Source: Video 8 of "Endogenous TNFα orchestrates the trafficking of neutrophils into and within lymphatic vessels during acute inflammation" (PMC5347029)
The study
The authors inflame the cremaster muscle of living, anaesthetised mice and film neutrophils in and around its lymphatic vessels by intravital confocal microscopy, testing which signals and adhesion molecules play a part in their behaviour.

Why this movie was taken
It is the anti-MAC-1 condition of a set with an isotype control antibody and anti-ICAM-1. MAC-1 is a leukocyte integrin that binds ICAM-1. A LysM-GFP mouse received complete Freund's adjuvant plus antigen, then a local injection of MAC-1 blocking antibody 4.5 h later; imaging began about 6 h after stimulation. Red: LYVE-1, lymphatic endothelium. Green: selected neutrophils, isolated as computer-made surfaces, so other GFP cells are hidden. PECAM-1 (blue) was also labelled but is not evident in the frames seen. Coloured lines are neutrophil tracks, coded by time (bar at lower right, blue/purple through red to yellow). Single panel, 3D reconstruction. Stacks were taken every minute, for 90 min or 2 h (the text gives both); no clock is printed. Tracks already appear in the first frame, so playback may not be one simple pass through time. Scale bar appears to read 40 µm.

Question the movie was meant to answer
How do neutrophils inside a lymphatic vessel move when MAC-1 is blocked, in path, speed and direction?

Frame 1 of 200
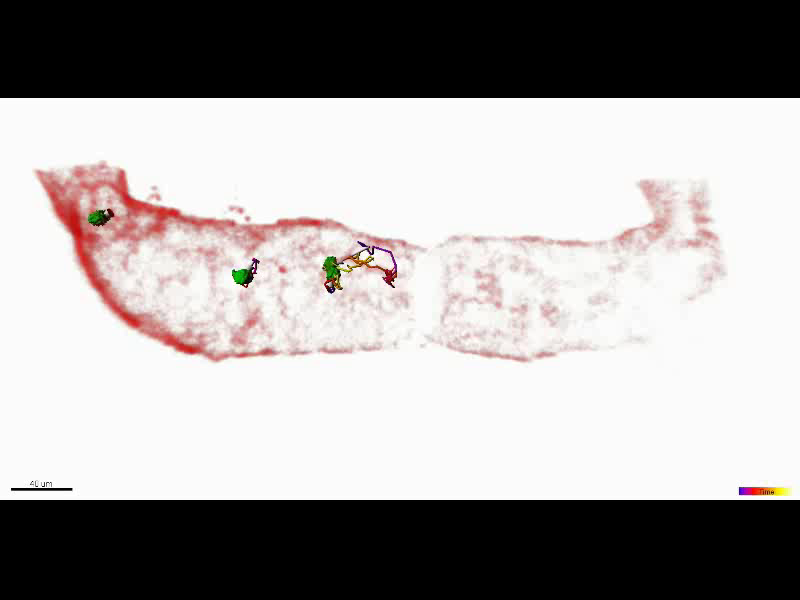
A lymphatic vessel in inflamed cremaster muscle is carrying neutrophils that have probably already crossed its wall. LYVE-1 outlines the endothelium as a tube roughly 75–90 µm wide with an upturned branch at each end; its patchy face probably reflects uneven LYVE-1 on a thin wall, and the pale band across the middle need not be a real break. These vessels normally drain fluid, antigen and leukocytes toward lymph nodes. Flow in lymphatic capillaries is slow, so leukocytes crawl along the inner wall rather than simply wash away (PMC8161367). Inflamed endothelium can raise ICAM-1, which neutrophil MAC-1 grips as the cell extends its front and pulls up its rear. Antibody against MAC-1 removes that grip, testing whether crawling stays fast and directed.

Selected neutrophils appear within the vessel outline: one near the left branch, one in the left half of the tube, and an elongated body farther along that could be two cells in contact. Others are hidden, so this is no count. The tracks are already drawn, so they summarise movement without yet giving its sequence. The longest path, beside the elongated body, doubles back on itself within about 45 µm, and the straight line drawn for its net displacement spans only about 23 µm; the other paths are short. That suggests active but poorly directed movement, though whether MAC-1 loss causes it requires the isotype control.

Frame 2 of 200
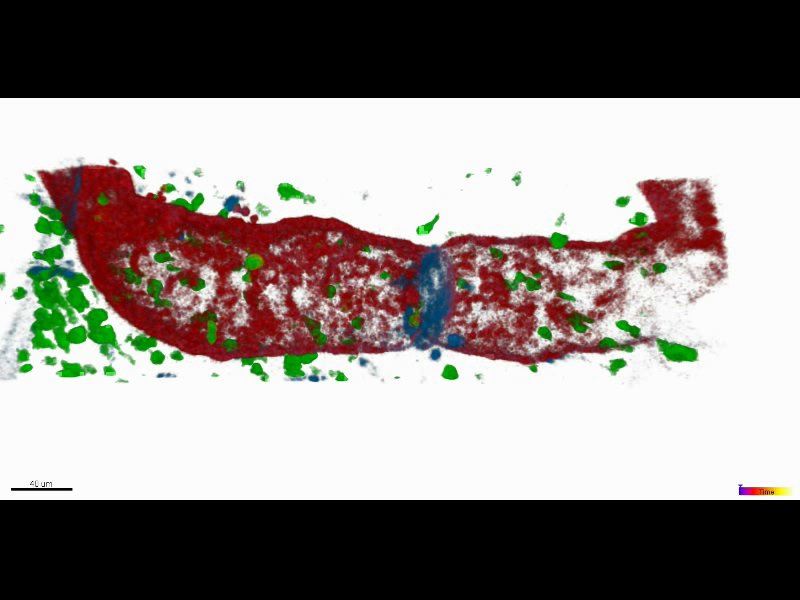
The inflamed tissue has recruited many more LysM-GFP cells than the three selected ones. With the full population now displayed, they crowd around the left end of the vessel and lie scattered along and over its length. Most are probably neutrophils drawn in by the adjuvant, though LysM-GFP also marks some monocytes and macrophages. Cells overlying the tube could be inside it, in its wall, or above or below it, so MAC-1 blockade has not visibly kept leukocytes away from the vessel, but entry cannot be judged here.

PECAM-1 is now evident and fills the pale band noted earlier, where the vessel narrows. This supports a continuous vessel with a LYVE-1-poor, PECAM-1-rich segment, perhaps a valve, although a crossing blood vessel remains possible.

The tracks have vanished and the time marker sits at its start, so frame 1 was probably a later summary view. This switch of display shows no migration.

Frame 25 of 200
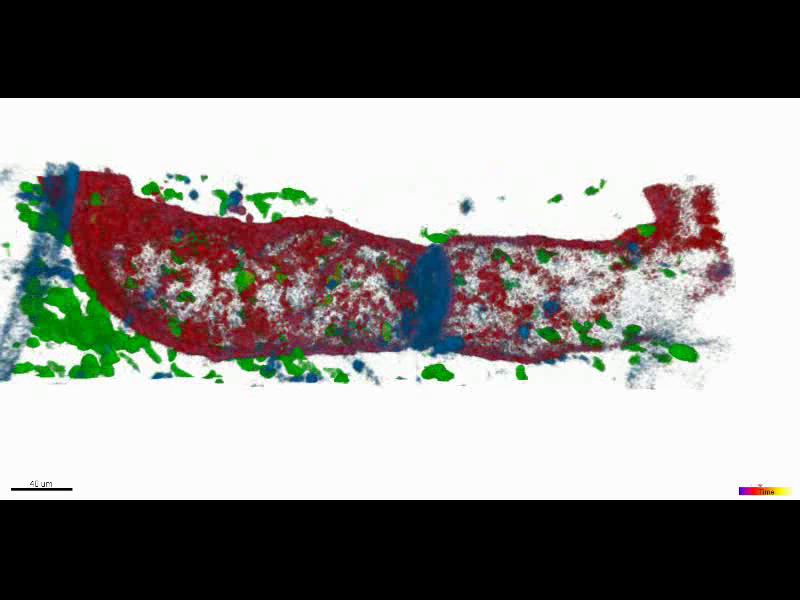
Leukocytes outside the lymphatic keep rearranging, while a few GFP cells within its outline barely travel. A cell in the left branch stays in place, and a rounded one along the tube shifts only about 15 µm. The time marker is roughly two-fifths along, so this is perhaps 35 to 45 minutes. If they are the same cells throughout, this fits the short tracks in frame 1: without MAC-1, neutrophils may lose traction on ICAM-1. A resting cell could look the same, and only the control can separate these.

The dense mass beside the left end is not good evidence of swarming: GFP cells abruptly thinned out and returned merged as PECAM-1 strengthened, which suggests a signal or focus change.

PECAM-1 now reveals a LYVE-1-negative tube beside the left end, probably a blood vessel and possibly a source of these neutrophils. The central PECAM-1 band stays confined to the lymphatic's constriction, favouring a valve over a crossing blood vessel.

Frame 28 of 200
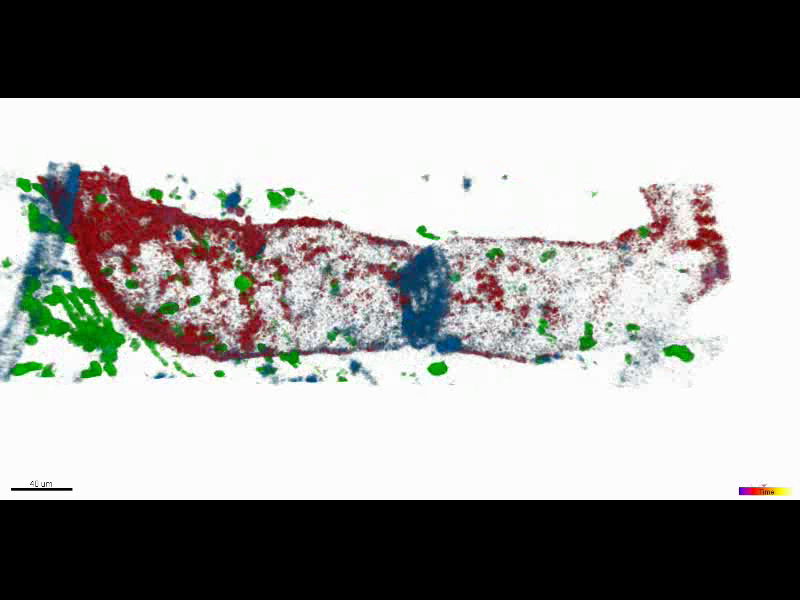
The lymphatic endothelium is unlikely to have shed LYVE-1 here. LYVE-1, PECAM-1 and GFP all held nearly steady, then thinned together in a single step while the vessel kept its outline and width. A drop in focus or signal explains that better than biology, and also why several GFP cells faded.

Through this drop, the rounded cell in the left half of the tube keeps its position and shape, extending its lack of travel by a few minutes. By contrast, a cell at the vessel edge above the constriction shifts its bulk about 10 µm and changes shape. Motility therefore persists nearby, though that cell may be outside, where other adhesions or the matrix could support it. MAC-1 blockade remains only one possible reason for the stationary cell.

The fainter PECAM-1 band now shows a hollow centre with denser margins, compatible with a valve seen obliquely. The mass beside the left end separates into parallel streaks, further weakening the case for a swarm.

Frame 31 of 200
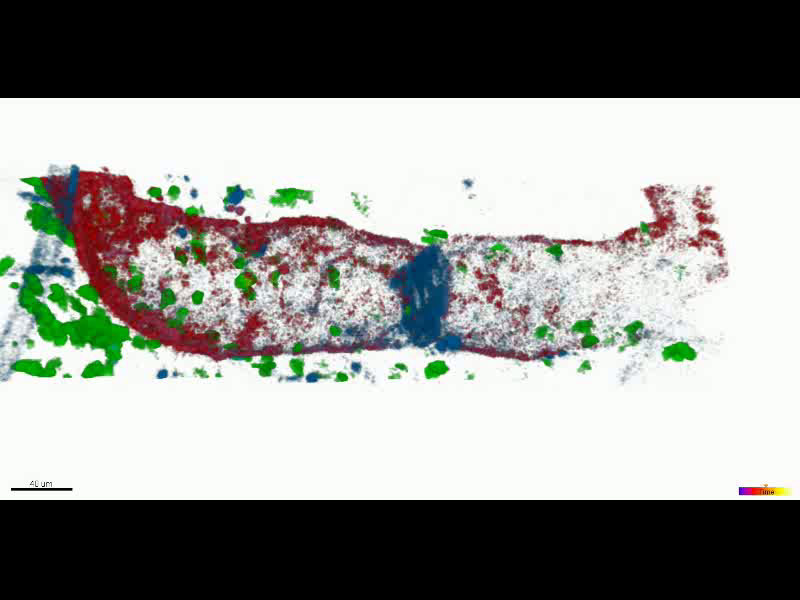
The rounded cell in the left half of the tube still makes no headway, moving no more than about 2 µm, though its smooth outline becomes irregular. GFP now overlaps LYVE-1 along one side, so the cell may lie against the endothelium, though depth could produce the same overlap. A cell held near the wall but not travelling is compatible with poor crawling without MAC-1, or simply with a resting or adherent cell.

The GFP cells that appear around it probably did not arrive by migration: many cells brighten or enlarge in one step across the tissue, so signal recovery is likelier. Two nearby elongated cells also look rounder, if they are the same cells, with only about 5 µm of displacement. Outside, the parallel streaks beside the left end merge into blocky bodies at the same step. I therefore withdraw those streaks as evidence against a swarm; tissue movement or uneven signal could explain both appearances.

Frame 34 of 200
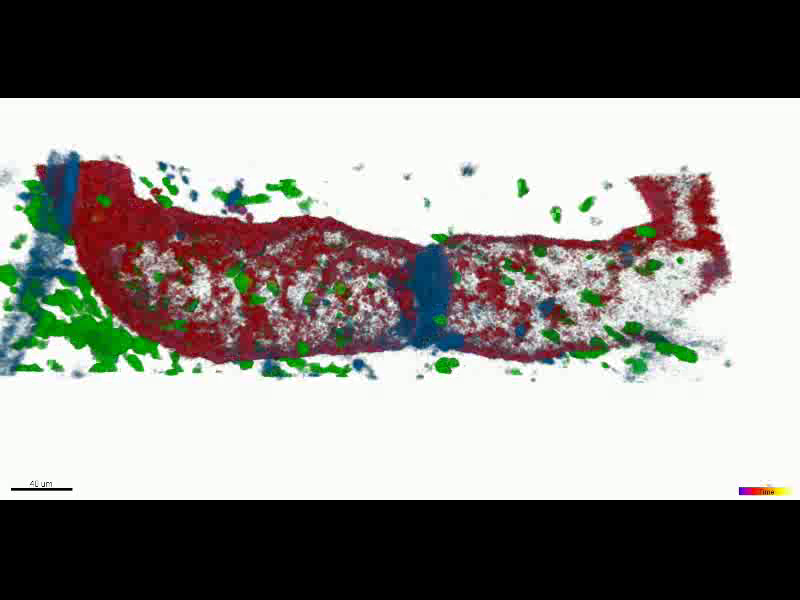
The tracked-over rounded neutrophil in the left half of the lymphatic still goes nowhere, staying within about 3 µm through both weaker and stronger signal. The time marker barely advances, however, so this adds little to the case for poor crawling without MAC-1. The cell looks smooth and round when GFP is weak and irregular again when it strengthens. I would therefore no longer treat its irregular outline at frame 31 as a shape change.

The endothelium has probably not gained LYVE-1: LYVE-1, PECAM-1 and GFP fell together, then rose together, while the vessel kept its width and constriction. At this stronger signal, LYVE-1 fills much of the previously bare wall, so some patchiness was weak detection, although the right end stays sparse. The hollow PECAM-1 band reappeared in the dim phase and filled in now, which fits a fixed valve-like structure and gives no evidence of leaflets opening or closing. GFP cells newly visible above the right half appeared in that same step, so recruitment cannot be inferred.

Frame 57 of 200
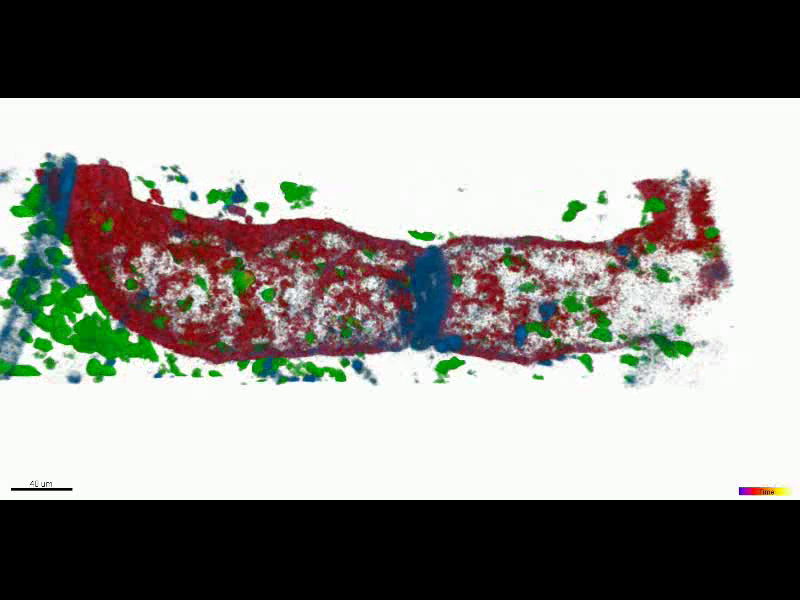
GFP cells gather and then separate over the right half of the lymphatic, the clearest cell event so far. A body about 14 µm across grows to 22–25 µm, too large for a typical single neutrophil, holds that size for roughly 20 minutes, then gives way to several smaller bodies spread over roughly 20 µm. It stayed large when LYVE-1 and PECAM-1 thinned, and broke up while they were strong, so a signal change does not explain it. Several leukocytes probably came into contact for a time, though overlap in depth could mimic this. Neutrophils elsewhere cluster using attractants and integrins; if these cells are intraluminal, blocking MAC-1 has not abolished short-range movement.

The rounded cell in the left half still has not travelled, while GFP cells outside near the right branch regroup repeatedly. So motility is general, but this cell is not using it. The time marker has moved on into the pale late end of its scale, where it is hard to see; this interval covers about a third of the record, probably 33–44 minutes, which makes that rest a long one.

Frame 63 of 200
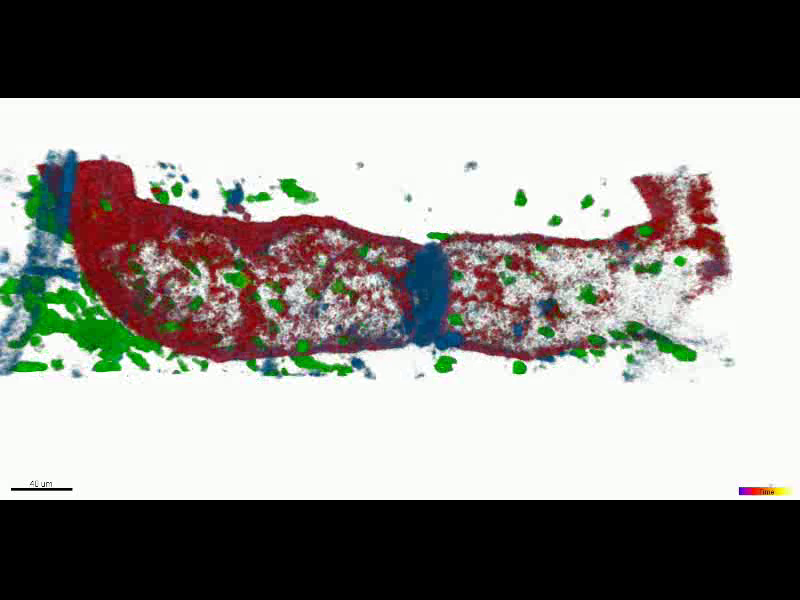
The former GFP cluster over the right half of the lymphatic continues to loosen, with no large group re-forming. Its bodies change from a curved mass to separate elongated cells, leaving one compact body about 10–12 µm across and others along the lower wall. Active crawling is probable, but neighbours move far enough between images that identities could be swapped. Outside, beside the right branch, a large GFP body becomes compact before three separate ones are visible there, compatible with dispersal or new arrivals.

In the left half, the bright rounded cell holds position, then becomes elongated with a shift of only about 4–5 µm. The left branch moves by a similar amount and a PECAM-1 side branch appears beside it, so tissue or focus shift may explain both changes. This is still confinement, compatible with MAC-1 loss but not proof of it.

The display has skipped time points, with each new image probably about 3–4 minutes after the last, so this interval is roughly 9–12 minutes and brings the record to its end.

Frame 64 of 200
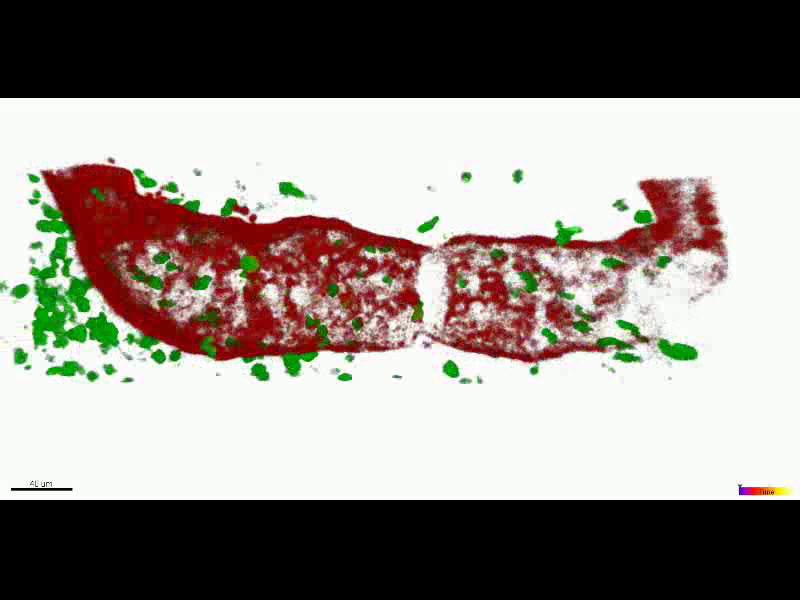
The leukocytes probably did not migrate to these new positions. Cells across the whole tissue change place at once, the time marker returns to its start and PECAM-1 disappears everywhere, so the record has most likely restarted with PECAM-1 hidden. The endothelium has not lost PECAM-1.

With it hidden, the constriction shows as a narrow, almost LYVE-1-free segment between LYVE-1-positive walls, so PECAM-1 was not simply masking LYVE-1 there. This strengthens the case for a valve, since LYVE-1 is low in valve regions of other lymphatics.

Beside the left end, separate leukocytes line the route of the probable blood vessel, whereas the later time point showed a merged mass against the lymphatic. Movement toward the lymphatic is possible, but PECAM-1 may have concealed cells.

In the left half, the nearest candidate for the rounded cell lies about 13 µm from its later position. If it is the same cell, its net travel was small, compatible with poor crawling without MAC-1.

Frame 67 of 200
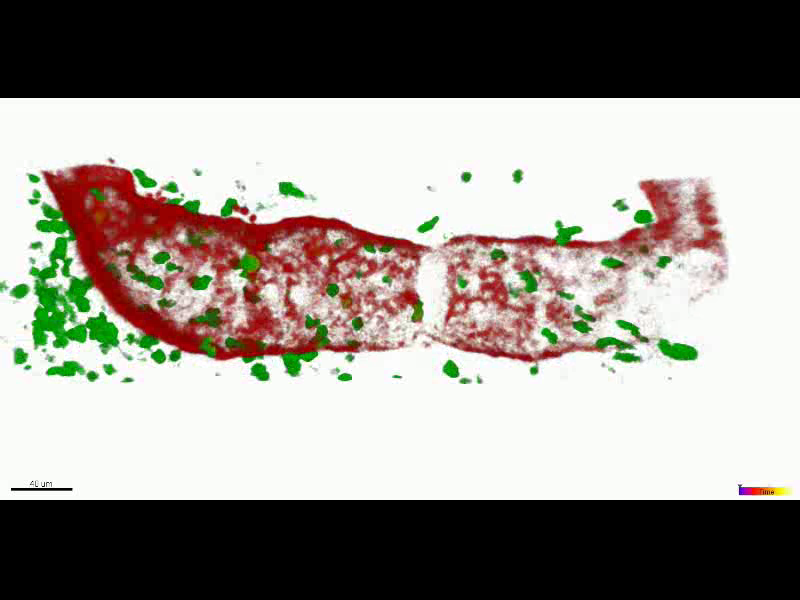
The leukocytes have not moved; LYVE-1 has been thinned so that cells behind the near lymphatic wall can be seen. LYVE-1 weakens in one step along the whole vessel, while GFP cells inside and outside its outline keep their position and shape and the time marker stays at the start. In the earlier signal drops LYVE-1 and GFP fell together, so this one is probably a deliberate display change, not endothelium shedding LYVE-1.

The thinner wall uncovers faint GFP bodies in the left branch and in the main tube left of the constriction. These cells lie deeper than the near wall, so they could be inside the lumen, as crawling neutrophils would be, but could also be in or beneath the far wall. They did not enter at this moment.

The constriction keeps its width and remains LYVE-1-free, still compatible with a valve. With no time passing, this says nothing yet about crawling without MAC-1.

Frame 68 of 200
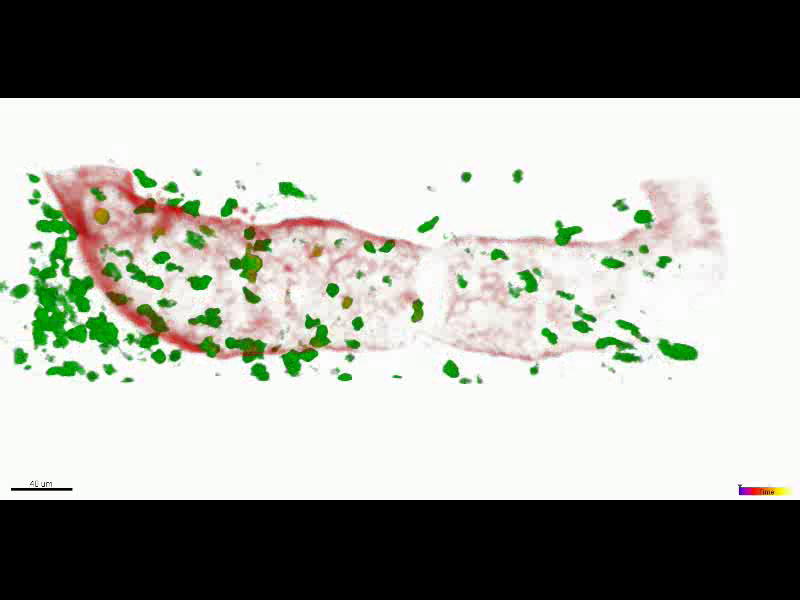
The leukocytes again stay put while LYVE-1 is thinned further, so this step adds anatomy rather than behaviour. GFP cells visible in both views keep their position and shape, and the time marker has not moved, so the endothelium is not losing LYVE-1.

More GFP bodies now show through the near wall, especially in the left half, the left branch and along the lower wall. Several blend with LYVE-1, so they probably lie behind or against endothelium. This makes a sizeable intraluminal population plausible despite MAC-1 blockade, but depth is still unresolved and some may be in or beneath the far wall.

The rounded body in the left half now appears crowded by several neighbours, in contact or overlapping in depth, so identity swaps could affect its apparent displacement. It and a body in the left branch, each about 10 µm across, are unusually smooth and may be computer-made surfaces or markers; their roundness should not be read as loss of polarity. Crawling remains untested here.

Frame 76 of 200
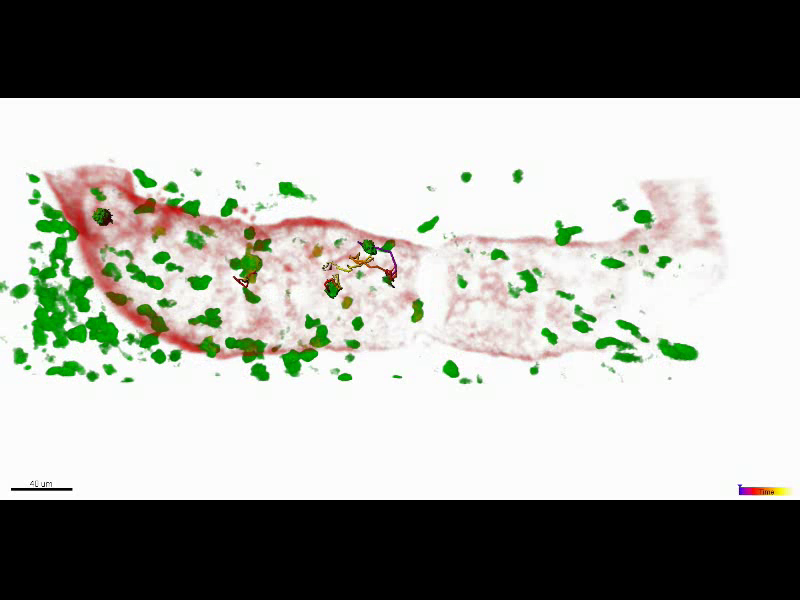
The neutrophils have not moved, because the time marker stays at its start; the restored tracks show where selected cells will go. The cell just left of the constriction sits on the early part of its path, so its order can now be read. It first travels along the vessel toward the constriction and then bends across it, ending this leg nearly 40 µm away and about 20 µm short of the constriction's centre. It lingers there, then zigzags back and ends only about 22–25 µm from its start, although the drawn path adds up to at least 160 µm. It is therefore motile but does not hold a direction, probably using other adhesions such as LFA-1, though drift with lymph could contribute.

Two other marked cells, one in the left branch and one left of the first, have tracks confined to about 10–15 µm. A fourth, short track lies near the crowded rounded body, whose overlapping neighbours may hide its earliest part. MAC-1 blockade thus seems compatible with both near-arrest and wandering; its effect needs the control.

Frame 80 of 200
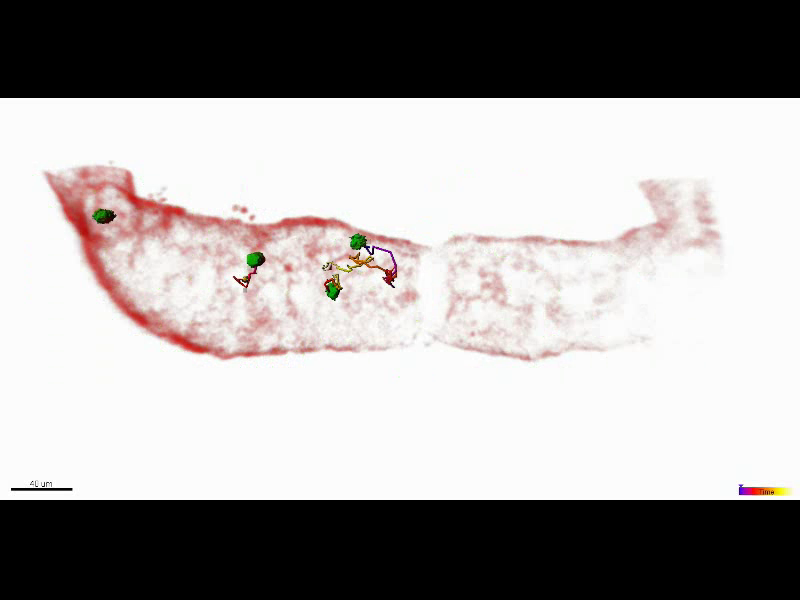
Four selected neutrophils now stand alone at the start of their recorded paths, with the surrounding LysM-GFP cells hidden rather than gone. The cell nearest the constriction sits on the earliest part of its track, about 8–9 µm back from its frame 76 position. Because that is against the track's time order and the marker stays at the start, a small rewind is likelier than a retreat.

The fourth cell, in the left half, is now visible at the early end of its short path. Its track leads about 15–20 µm away, then doubles back and stays nearby. The left-branch cell and the one beside the long track hold position.

So one neutrophil ranges widely and three stay local. This suits crawling that is possible but poorly sustained without MAC-1, though four chosen cells cannot show how common either behaviour is.

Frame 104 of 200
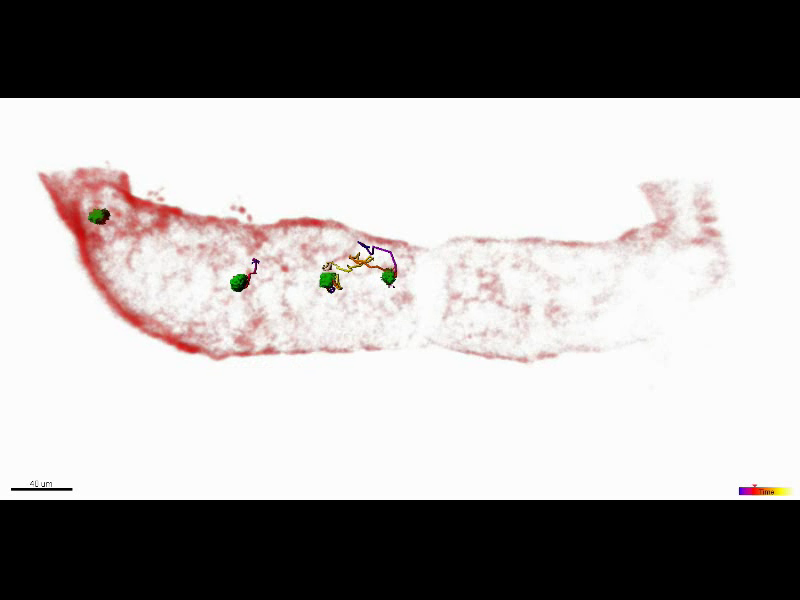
The neutrophil nearest the constriction crawls first and then stalls, so blocking MAC-1 has not abolished movement. In the first half of the interval it ends nearly 40 µm from its start, stretching out along its path as it moves toward the constriction and then turning across the vessel face. It then shuffles within about 10 µm, more than 20 µm short of the constriction's centre. Elongation and turning suit active crawling better than passive drift, perhaps using LFA-1 or other adhesions. The displayed images are probably about 2–2.7 minutes apart, so the run goes at about 4–6 µm/min.

The left-half neutrophil does the reverse, holding still before moving about 18 µm, mostly across the vessel and partly away from the constriction. That matches the early shift of the rounded cell seen in the first pass, so they are probably the same neutrophil, mobile early and resting afterwards. The third cell shifts only about 7–9 µm, while the left-branch cell's 3 µm resembles the shift of the vessel wall beside it.

These cells alternate between runs and pauses without a shared direction. That fits poorly sustained crawling without MAC-1, though unblocked neutrophils may also pause and turn.

